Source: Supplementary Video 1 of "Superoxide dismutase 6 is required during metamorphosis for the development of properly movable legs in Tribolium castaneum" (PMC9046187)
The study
The authors inject double-stranded RNA to knock down TcSOD6, a predicted secreted member of the superoxide dismutase family of antioxidant enzymes, and ask what the gene does during metamorphosis. Control beetles receive dsRNA against TcVer, a gene needed for normal eye pigmentation.

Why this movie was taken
It is part of the description of adults after knockdown. A GA-1 strain beetle was injected with TcSOD6 dsRNA (600 ng) as a pharate pupa (prepupa), 1 day before the pupal molt, and examined at adult eclosion, 8 days after injection. A companion movie shows a TcVer dsRNA control. Single view of one whole beetle, underside facing the camera, by digital light microscopy in natural colour; there is no fluorescent marker. No clock or scale bar is visible in the frames seen, and the frame interval and scale are not stated.

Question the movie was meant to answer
How does an adult injected with TcSOD6 dsRNA before the pupal stage move its body and appendages (legs, antennae, mouthparts)?

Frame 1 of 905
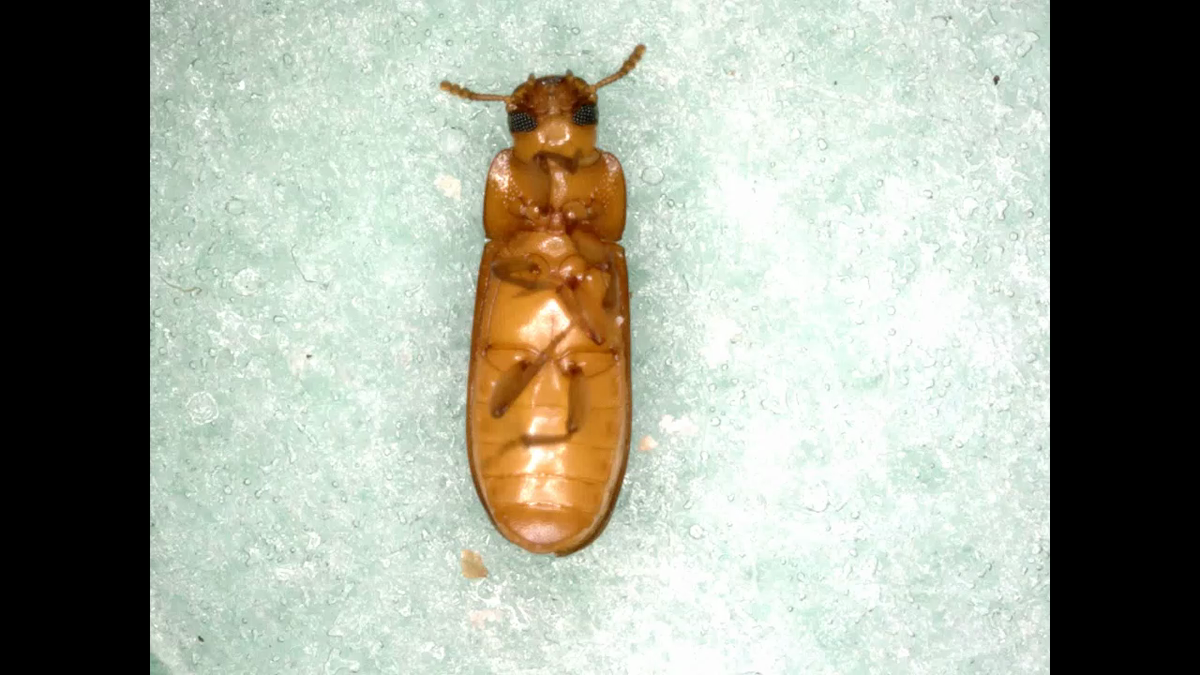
This red flour beetle has completed the change from pupa to adult in outward form, but one frame cannot show whether its motor system works. The head bears pigmented compound eyes, extended clubbed antennae and short mouthpart palps. The elytra enclose the abdomen, no old pupal skin clings to the appendages, and the cuticle looks at least partly tanned. Dark eyes fit a knockdown that leaves TcVer untouched.

In insects generally, rhythm-generating circuits in the thoracic ganglia drive motor neurons to the leg muscles, while sensory feedback from the legs coordinates the steps. A healthy adult on its back typically swings its legs, seeks a foothold and twists to right itself. Much of this neuromuscular system is remodelled in the pupa, so dsRNA given just before the pupal molt could disturb its building or its later function. TcSOD6 is predicted to be secreted, and SOD enzymes convert superoxide to hydrogen peroxide, so its loss might alter redox balance outside cells; that link is a hypothesis here.

At this moment the beetle lies on its back with its jointed legs bent inward over the thorax and abdomen, and both hind tibiae cross the midline. No foot reaches out beside the body. This folded, uneven posture could be a pause, mid-stroke or weak coordination; only later frames can separate these.

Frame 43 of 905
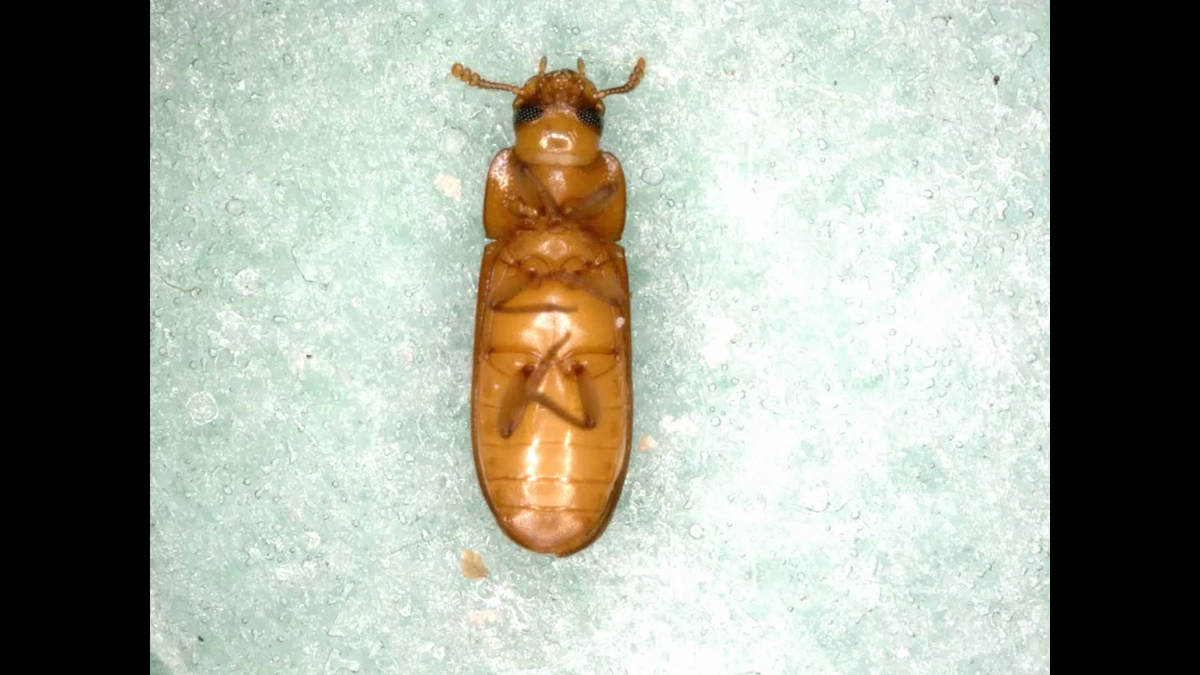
The beetle's leg motor system is active: flexor and extensor muscles repeatedly reposition five of the six legs, which argues against general paralysis. The left hind knee opens until its foot reaches across the abdomen and just past the opposite body edge, folds tightly, opens and folds again, while the forelegs sweep over the prothorax and the middle legs change their bend. The first frame's uneven posture was therefore partly mid-stroke. The right hind leg, however, stays folded with its tibia across the midline at nearly the same angle throughout; a resting hold, a stiff joint or weak motor drive would each look like this.

Neck muscles raise the bowed head at once, which brings the palps into view; the palps then keep their angle to the head, so their own muscles need not be acting. The antennae change little afterwards. The trunk neither rolls nor rights itself. The legs find no foothold in the air, and the TcVer companion beetle also stays on its back, so failed righting alone does not show a defect. That beetle does spread its legs well beyond its body, whereas here they work mostly folded over the underside.

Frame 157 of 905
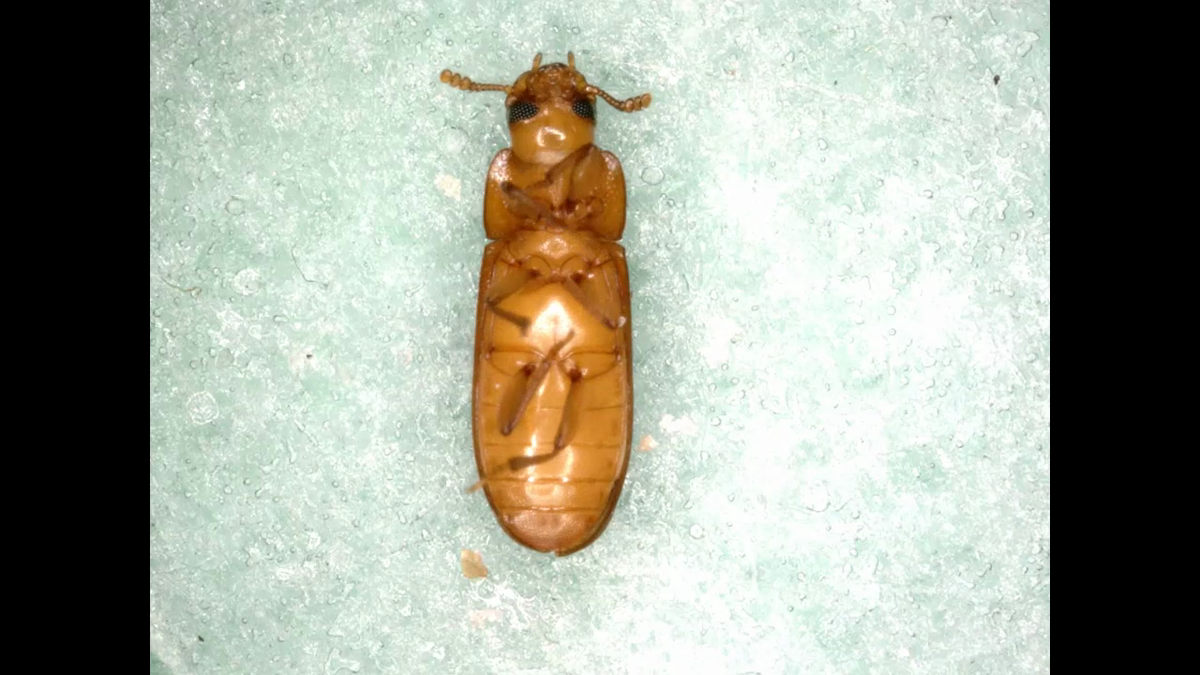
The beetle keeps up a whole-body search from its back, and the antennal motor system now clearly joins in. The left antenna swings back beside the head, forward again, then outward, while the right changes less. Muscles at the antennal base must therefore work on at least the left side. The head also tilts, so the neck muscles remain active.

The forelegs reach toward the head, sweep back behind the prothorax and come forward again. The middle legs keep refolding, and the left hind leg opens, folds for a long spell, swings its femur outward and then opens until its foot lies across the opposite body edge.

The right hind knee stays folded, but its femur swings backward early in the interval and then returns. The hip is therefore driven, and any stiffness, weak drive or holding lies mainly at the knee. Its partner in the same segment opens and folds freely, suggesting a local cause. Injected dsRNA acts through the whole beetle in this species (PMC9295526), so this one-sidedness alone does not point to TcSOD6 loss. The trunk has not righted.

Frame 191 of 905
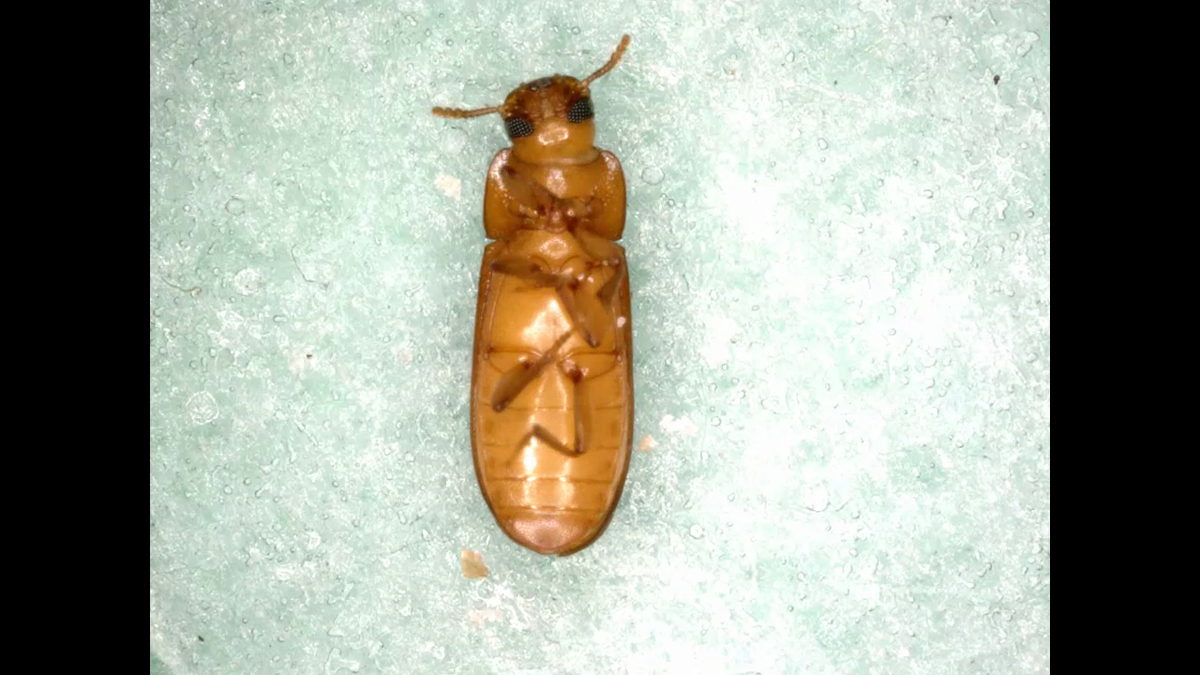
The left foreleg's motor circuit now produces a repeated stroke. Its base muscles swing the leg forward under the head, back behind the prothorax, forward beside the left eye, then back again. The right foreleg stays mostly forward and the left middle leg barely moves, so no alternating, walking-like pattern appears. Without ground contact, weak load feedback could explain this as readily as TcSOD6 loss. Grooming is possible, but I see no clear antennal contact.

Neck muscles turn the head to the beetle's right late in the interval. The left antenna swings forward further than the turn would carry it, so its own muscles act; the right antenna mostly follows the head.

The left hind knee flexes tightly, then opens slightly. The right hind femur slowly shifts forward and probably lifts while its knee stays folded, which again places any stiffness or holding mainly at the knee rather than the hip.

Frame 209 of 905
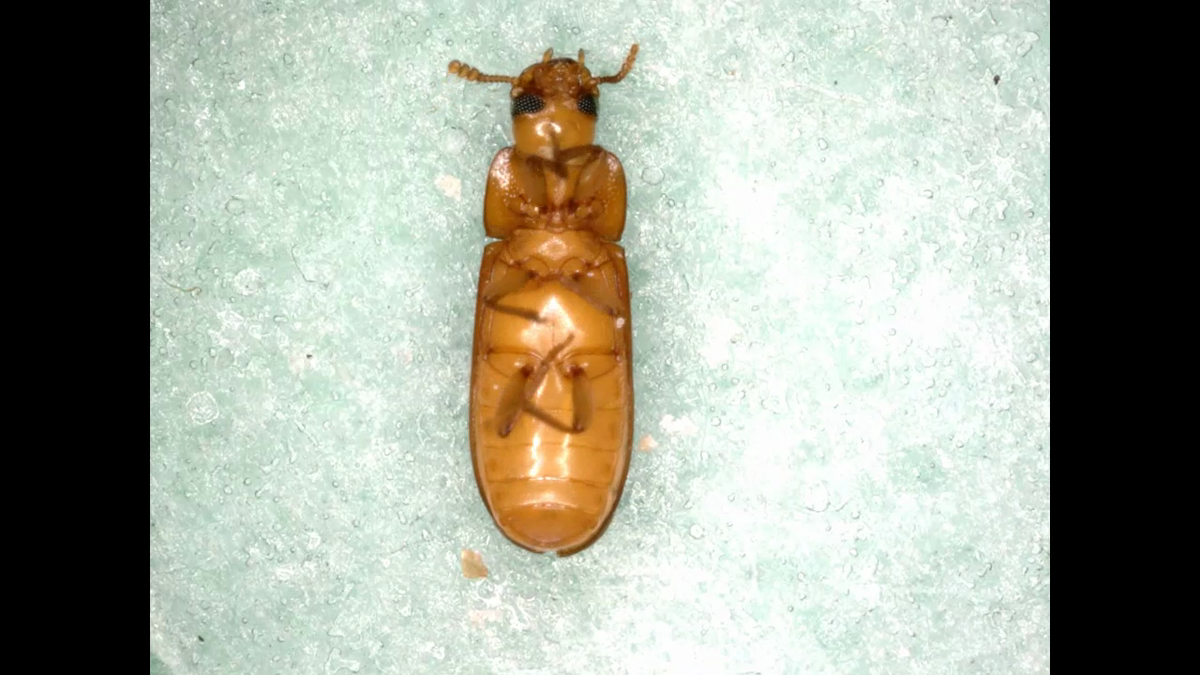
The beetle's front-leg circuits now coordinate the two sides: the right foreleg swings back behind the prothorax while the left swings out and forward, and then the right comes forward too, so both tibiae fold beneath the neck. One out-of-phase exchange therefore occurs here, though a single exchange followed by convergence is not a walking rhythm. The paired pose may be searching or the start of grooming.

The right middle knee opens, and the previously quiet left middle leg swings outward late. The left hind knee extends, then folds quickly and stays flexed over the midline. The right hind femur swings backward while its knee remains tightly folded, strengthening the case for a mobile hip and a restriction mainly at the knee.

Neck muscles straighten the head and probably tip it, bringing the forward-pointing palps into view. The trunk still has not turned over.

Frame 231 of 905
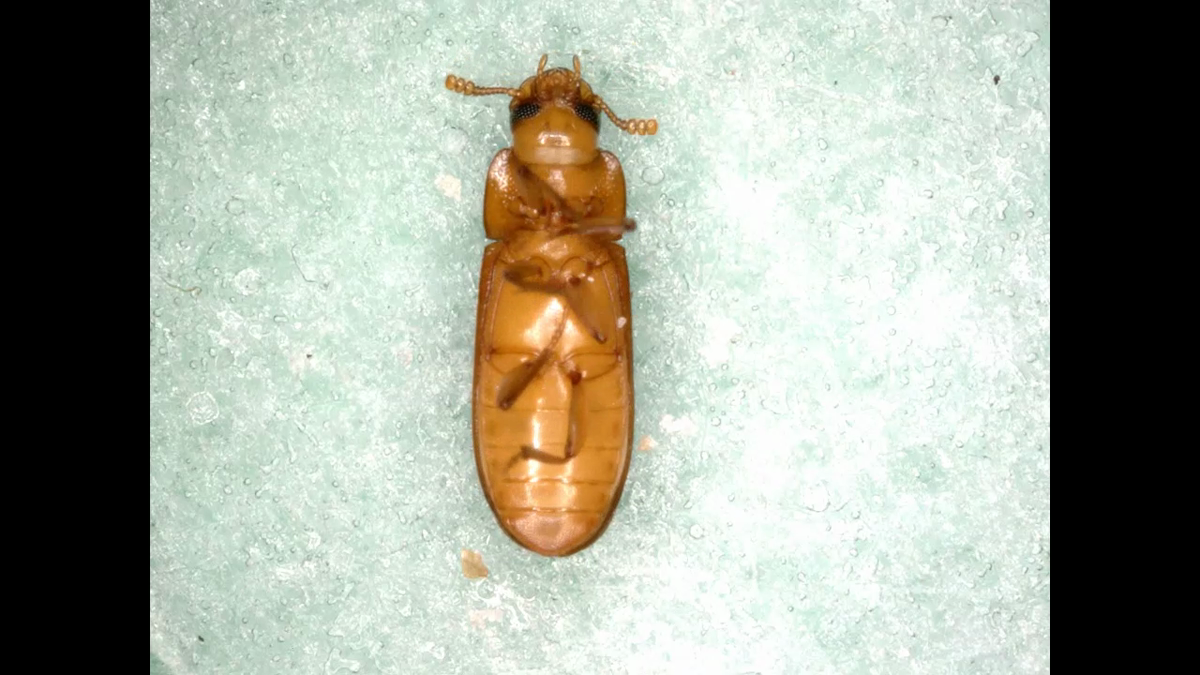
The foreleg circuits separate the paired pose again, with muscles at the left base swinging that leg outward beside the neck and then rapidly back behind the prothorax, until its foot reaches past the body edge. The right foreleg keeps its knee forward and mainly refolds its tibia. This second opposed posture supports flexible left-right control but still not a sustained walking rhythm, and the lack of antennal contact makes grooming less likely than searching.

The left middle leg makes a brief forward stroke before swinging back, and the right middle leg pulls in late. The left hind knee opens partway, while the right hind femur moves forward again with its knee still tightly folded, repeating the dissociation between a mobile hip and a fixed knee. Late on, the left antenna swings backward while the right barely follows, showing independent muscle control at its base. The beetle still has not righted itself, and only comparison with TcVer controls could link any of this to TcSOD6 loss.

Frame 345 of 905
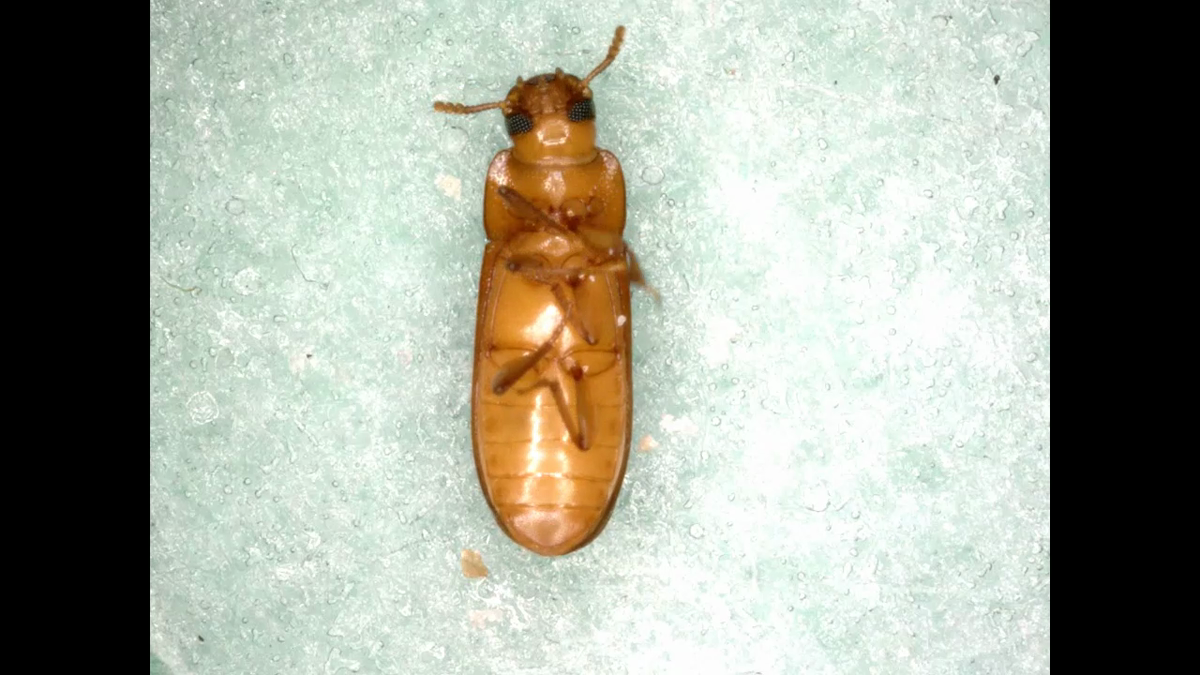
The left foreleg's circuit now sets the pace of an irregular search: its muscles send the leg forward to the head and sweep it back about six times. On several passes the tibia and foot lie over the left eye, close to the antennal base, before the leg swings outward past the body edge. Eye or antennal wiping is therefore possible, though one view cannot show contact. The right foreleg mostly stays forward with smaller strokes, so the pair does not alternate steadily.

The right middle leg swings outward, draws in, then pushes its knee beyond the body edge with the tibia trailing before it refolds over the thorax, while the left middle leg moves little. Midway, the left hind femur swings far forward and outward, holds there with the tibia hanging back, and returns. The right hind femur then swings briefly backward and forward again with its knee still folded, further evidence for a working hip.

Neck muscles tip the head, alternately exposing and covering the pale neck membrane, and finally turn it to the beetle's right. The left antenna swings far forward before that turn, so its basal muscles must act. Continued activity without righting probably reflects missing footholds, though weak coordination remains possible.

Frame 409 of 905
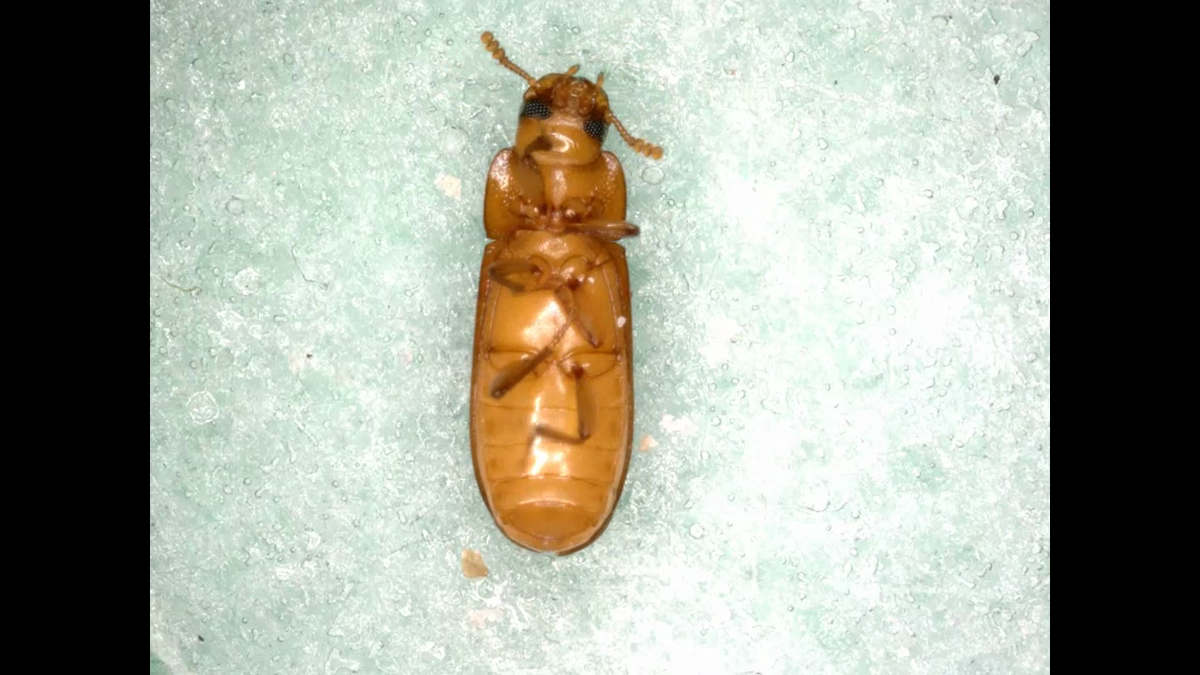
The front-leg circuits begin with both forelegs swept back together, rather than opposed. The left leads the return, swinging out and forward until it crosses the left eye, and the right follows shortly after, so both are briefly forward. The left then sweeps back while the right stays forward. This is a short lag followed by separation, not a full alternating cycle. The left foreleg goes on stroking out and back while the right holds, so the two sides remain loosely coupled without ground contact.

The left hind femur twice swings far outward and forward and returns, its knee folded, and the knee opens wide late before settling near a right angle. Its hip and knee muscles are thus both working. The left middle leg stays swept back, and the right hind leg holds its folded pose with little hip movement.

Neck muscles straighten the head, then turn it sharply to the beetle's left. The left antenna sweeps back much further than that turn explains, so its basal muscles act. The right foreleg ends under the head, possibly to groom, but touches no antenna. The beetle has not righted.

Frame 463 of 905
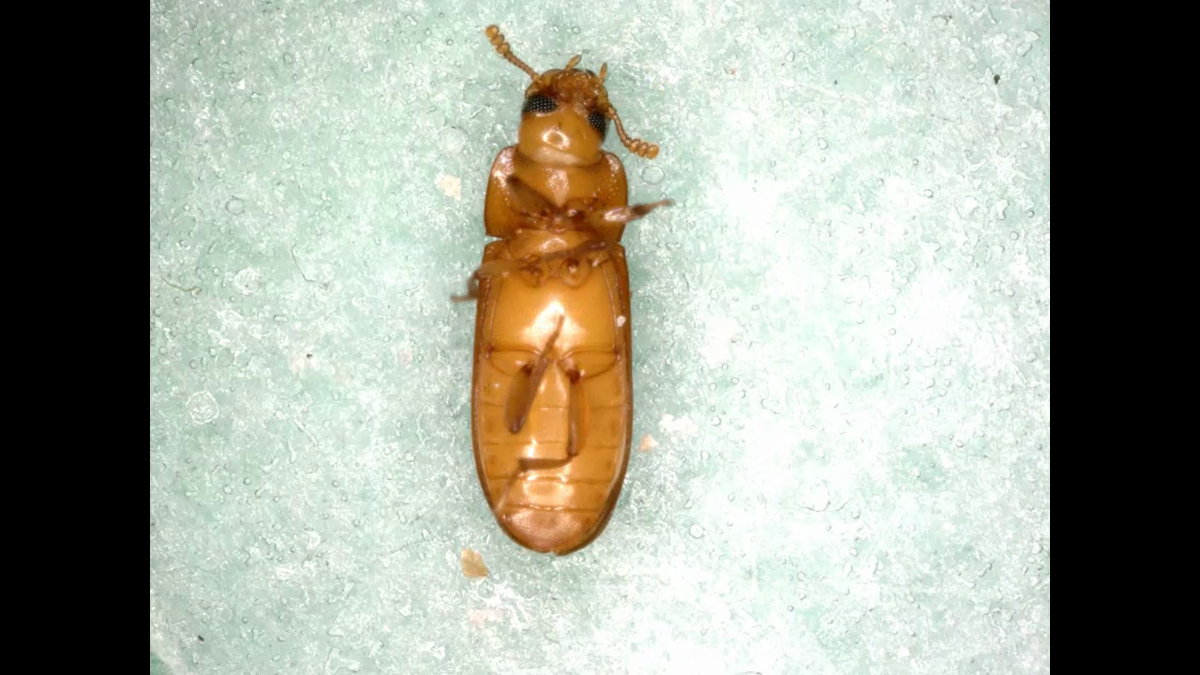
The beetle's front and hind leg circuits on the left briefly act in step, a first hint of coupling between segments. While the right foreleg swings back, the left foreleg reaches forward beside the neck and the left hind femur is held forward with its knee tightly folded. Both left legs then move back as the right foreleg returns. The left hind knee opens only later, after its femur has moved back, so hip and knee muscles are sequenced in that leg.

In insects generally, a tripod gait pairs these left legs with the opposite middle leg. That right middle leg instead extends early and keeps its foot just past the body edge through the rest of the interval, so it does not step with them. The left foreleg soon folds under the neck, crosses the left eye and then stretches far out beside the prothorax, while its hind partner stays back. The left middle leg, long swept back, swings forward late.

The right hind femur also swings rapidly backward at the end, its knee still folded. That renews the evidence for a working hip and a held or stiff knee. The left antenna moves forward, then back; the trunk does not right itself.

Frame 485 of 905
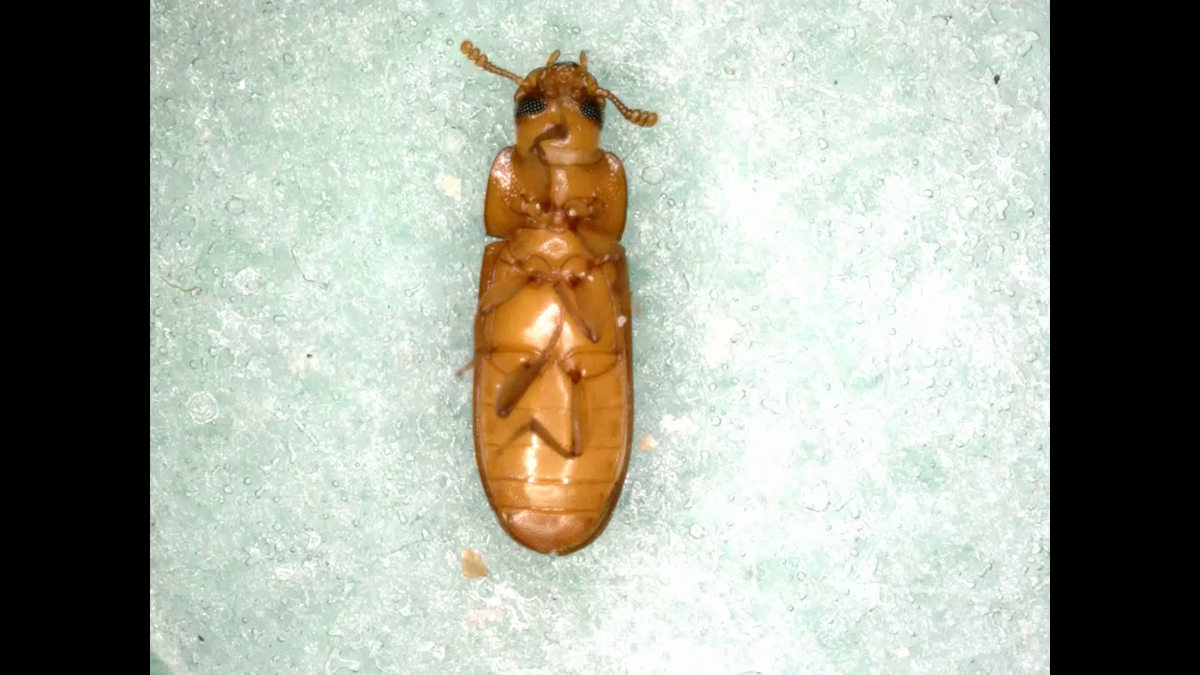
The beetle's fore- and middle-leg circuits now run without stable coupling, which weakens the earlier hint of a tripod. Muscles at the left base swing the extended left foreleg back just as the left middle leg also sweeps back; in a tripod gait these neighbours would move in opposite directions. The right middle leg holds outward until late, then goes back too, so the middle legs end in similar positions instead of alternating.

The forelegs do keep some left-right opposition. The right comes forward and folds under the neck as the left retreats; the left briefly swings outward again and then returns behind the prothorax, while the right reaches beneath the head. That could begin grooming, but no antennal contact shows.

The left hind knee folds tighter while its femur barely moves, and the right hind femur drifts forward and outward with its knee still folded. Neck muscles straighten the head, largely carrying the antennae with it. The trunk stays on its back, so the effort still produces no righting.

